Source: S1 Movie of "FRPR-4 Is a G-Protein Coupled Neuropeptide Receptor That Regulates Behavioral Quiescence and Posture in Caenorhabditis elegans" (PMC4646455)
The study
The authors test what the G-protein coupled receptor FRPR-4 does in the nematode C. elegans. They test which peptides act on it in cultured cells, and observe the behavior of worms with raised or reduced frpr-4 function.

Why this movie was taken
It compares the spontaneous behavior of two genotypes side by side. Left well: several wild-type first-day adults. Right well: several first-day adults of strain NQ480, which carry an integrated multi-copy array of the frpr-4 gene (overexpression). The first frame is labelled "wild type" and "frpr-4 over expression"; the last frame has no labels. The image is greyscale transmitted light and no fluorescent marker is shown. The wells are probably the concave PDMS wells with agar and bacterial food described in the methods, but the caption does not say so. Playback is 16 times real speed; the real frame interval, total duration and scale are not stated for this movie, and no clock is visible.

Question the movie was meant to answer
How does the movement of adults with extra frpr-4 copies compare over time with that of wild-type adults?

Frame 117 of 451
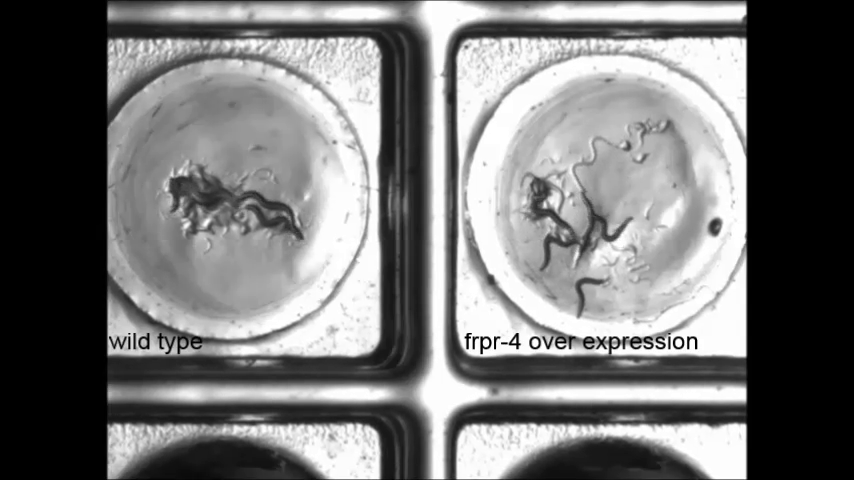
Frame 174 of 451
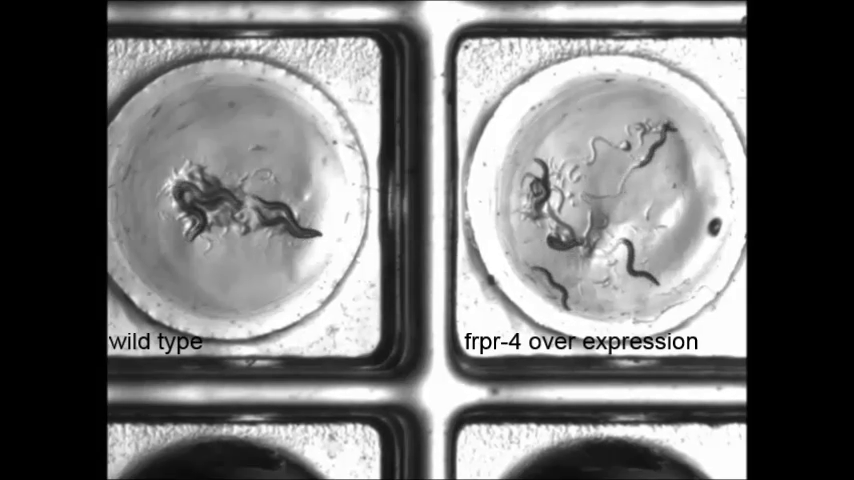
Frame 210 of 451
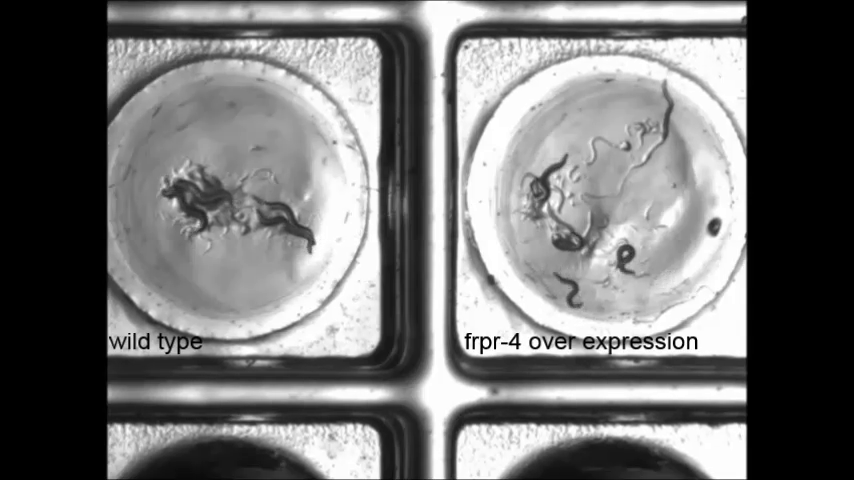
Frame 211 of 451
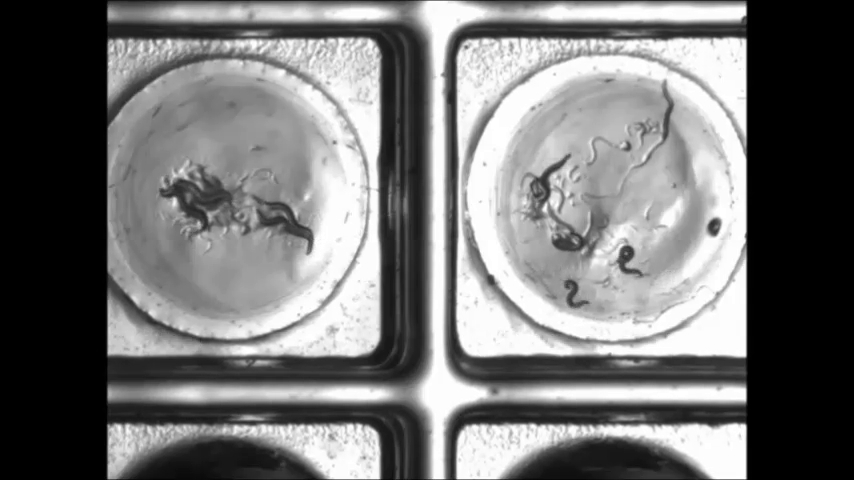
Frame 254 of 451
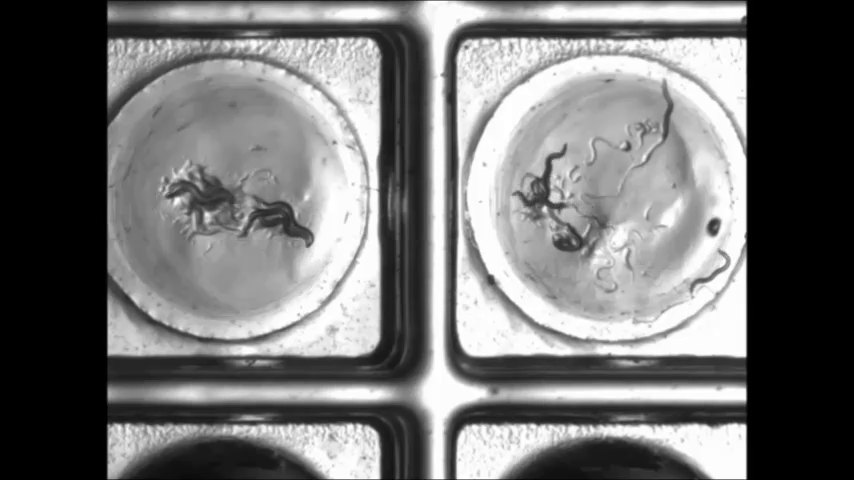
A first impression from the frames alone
Quiet overexpressors restart with a tight coil before they travel. Three stall-to-travel transitions follow the same order. The uppermost adult is nearly still at 65-78, coiled at 91 and crawling back at 103. The lowest adult barely moves at first, doubles over at 206-219 and travels by 232. The upper-right adult holds its posture for a long time, is tightly coiled near 386, open at 399 and travelling by 412. Reversals with omega turns are a known way for worms to reorient. As a consistent first act after a pause, however, the coil suggests that the circuit ending a quiet state and the head motor neurons producing ventral turns (such as SMD and RIV) are engaged together. Extra FRPR-4 could lower the turn threshold on exit, or motor output could rebound after inhibition. Both mechanisms are inference, and three cases are few.

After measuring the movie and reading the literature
Resting worms restart by backing and coiling
In the frpr-4 overexpression well, 4 of 8 restarts that could be scored led to a coil soon afterwards, which is not clearly more than these often-coiling worms do while moving, and the manoeuvre looks like the ordinary reverse-and-turn made by worms with deep body bends.

The claim was that worms with extra frpr-4 leave a quiet spell with a tight coil, consistently enough to suggest a link between the circuit ending quiescence and the ventral-turn neurons. The test it needs, wild-type and overexpressing exits at matched pause length, cannot be run here: wild-type worms in S1 are clumped, and the wild-type worm in S3 never pauses. Neural activity is not recorded.

The events exist. The uppermost adult shows no detectable motion over about 61-77, then backs along its track, loops and leaves. The upper-right adult is almost motionless from about 189 to 350, moves its head and front for some 20 frames, then backs at 380-383 and coils at 384-391. The second case was pinned on the wrong worm; the lower-right neighbour is the real example, still at 198-203, backing at 205 and omega-shaped at 206-211.

The consistency does not hold. Of eight exits I could score, four had a coil starting within 18 frames. The others were the upper-right adult, whose coil came later, two restarts of the lowest adult under contact, and a rim worm that hooked without a clear self-coil.

Coils are also common without a pause. A check counted 13 onsets in 346 moving worm-frames, a 49% chance per window. That count is generous: it includes case 3, the slow worm's omega and four one-frame flags. Removing all six by hand leaves about 31%, and the first reader's three of three then reaches p of about 0.03, against my reading. But those three were hand-picked; four of eight gives p of about 0.20. So I find no clear excess and cannot exclude a modest one. S4, the same strain without food, has eight coil episodes, mostly without a preceding pause, though one follows a low-motion run; wild-type S3 has one. The tapped S2 worm restarts without a closed coil in sampled frames.

The best reading is ordinary: a worm resuming by reversing makes the usual omega or delta turn, and deep bends make it look like a coil. The order of acts is seen; the cause is inferred. Fig 3 and the text report quiescent bouts and deeper bends; I found no account of how bouts end, though other figures were judged from captions. The nearest paper opened, PMC5030097, describes pause, reversal and omega in escape; reversals also follow RIS-driven stops. What is left as new is a small description of exits in this strain. SMD or RIV involvement is untested.

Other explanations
1. Specific coupling of quiescence exit to the ventral-turn circuit (SMD, RIV), raised by FRPR-4. For: reverse-then-turn in 5 restarts including the slow worm. Against: 4 of 8 scored exits lack a prompt coil, case 3 begins with other movement, no neural data, no wild-type comparison. Mechanism untested. About 12%.
2. Setting: head at the rim or lawn border, so the worm must back out. For: case 3 faces the rim, case 2 points towards it. Against: case 1 and the exit at 50 are away from the rim. About 12% as main cause.
3. Touch by neighbours. For: the lowest adult restarts twice under another worm, a neighbour's head moves near the upper-right adult just before 380, and clump worms lie close to the worm that leaves at 50. Against: the two clear contact exits gave no coil, and no contact is visible in cases 1 and 2. About 6%.
4. Selection explains the claimed consistency rather than the events: coils stand out in sparse stills, case 2 was placed on the wrong animal, and non-coil exits were missed.

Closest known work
PMC5030097 (opened passages), nearest: spontaneous omega and delta turns, and an escape response described as pause, reversal, omega turn. Same order of acts; its pause is brief and stimulus-evoked. PMC6736843 (opened passages): RIS is a stop neuron, reversals follow RIS photostimulation, and forward-reverse transitions pass through brief pauses. Same stop-then-reverse link; different genotype, no coils after long quiescence in the passages read. PMC3614513 (abstract only): tyramine and SER-2 in the tight ventral turn after touch. PMC4099128 (abstract only): posture and flips in larval lethargus. PMC4646455 (opened): same strain, deep bends and quiescence. Left as new: only the description of exits in this strain, in a handful of worms.

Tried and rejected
Automatic tracking of the wild-type clump: fragments are parts of clumped worms, so its pause and coil counts mean nothing. Fully automatic scoring of exits: worms overlap too often, and a check mislabelled case 3 as a moving coil because its track was broken at 350, so exits were scored by eye. My earlier illustrative five of eight is withdrawn for the listed 4 of 8. S4 low-motion runs as quiescence: one is a held coil. Seconds were not assigned, as the frame interval is not stated.

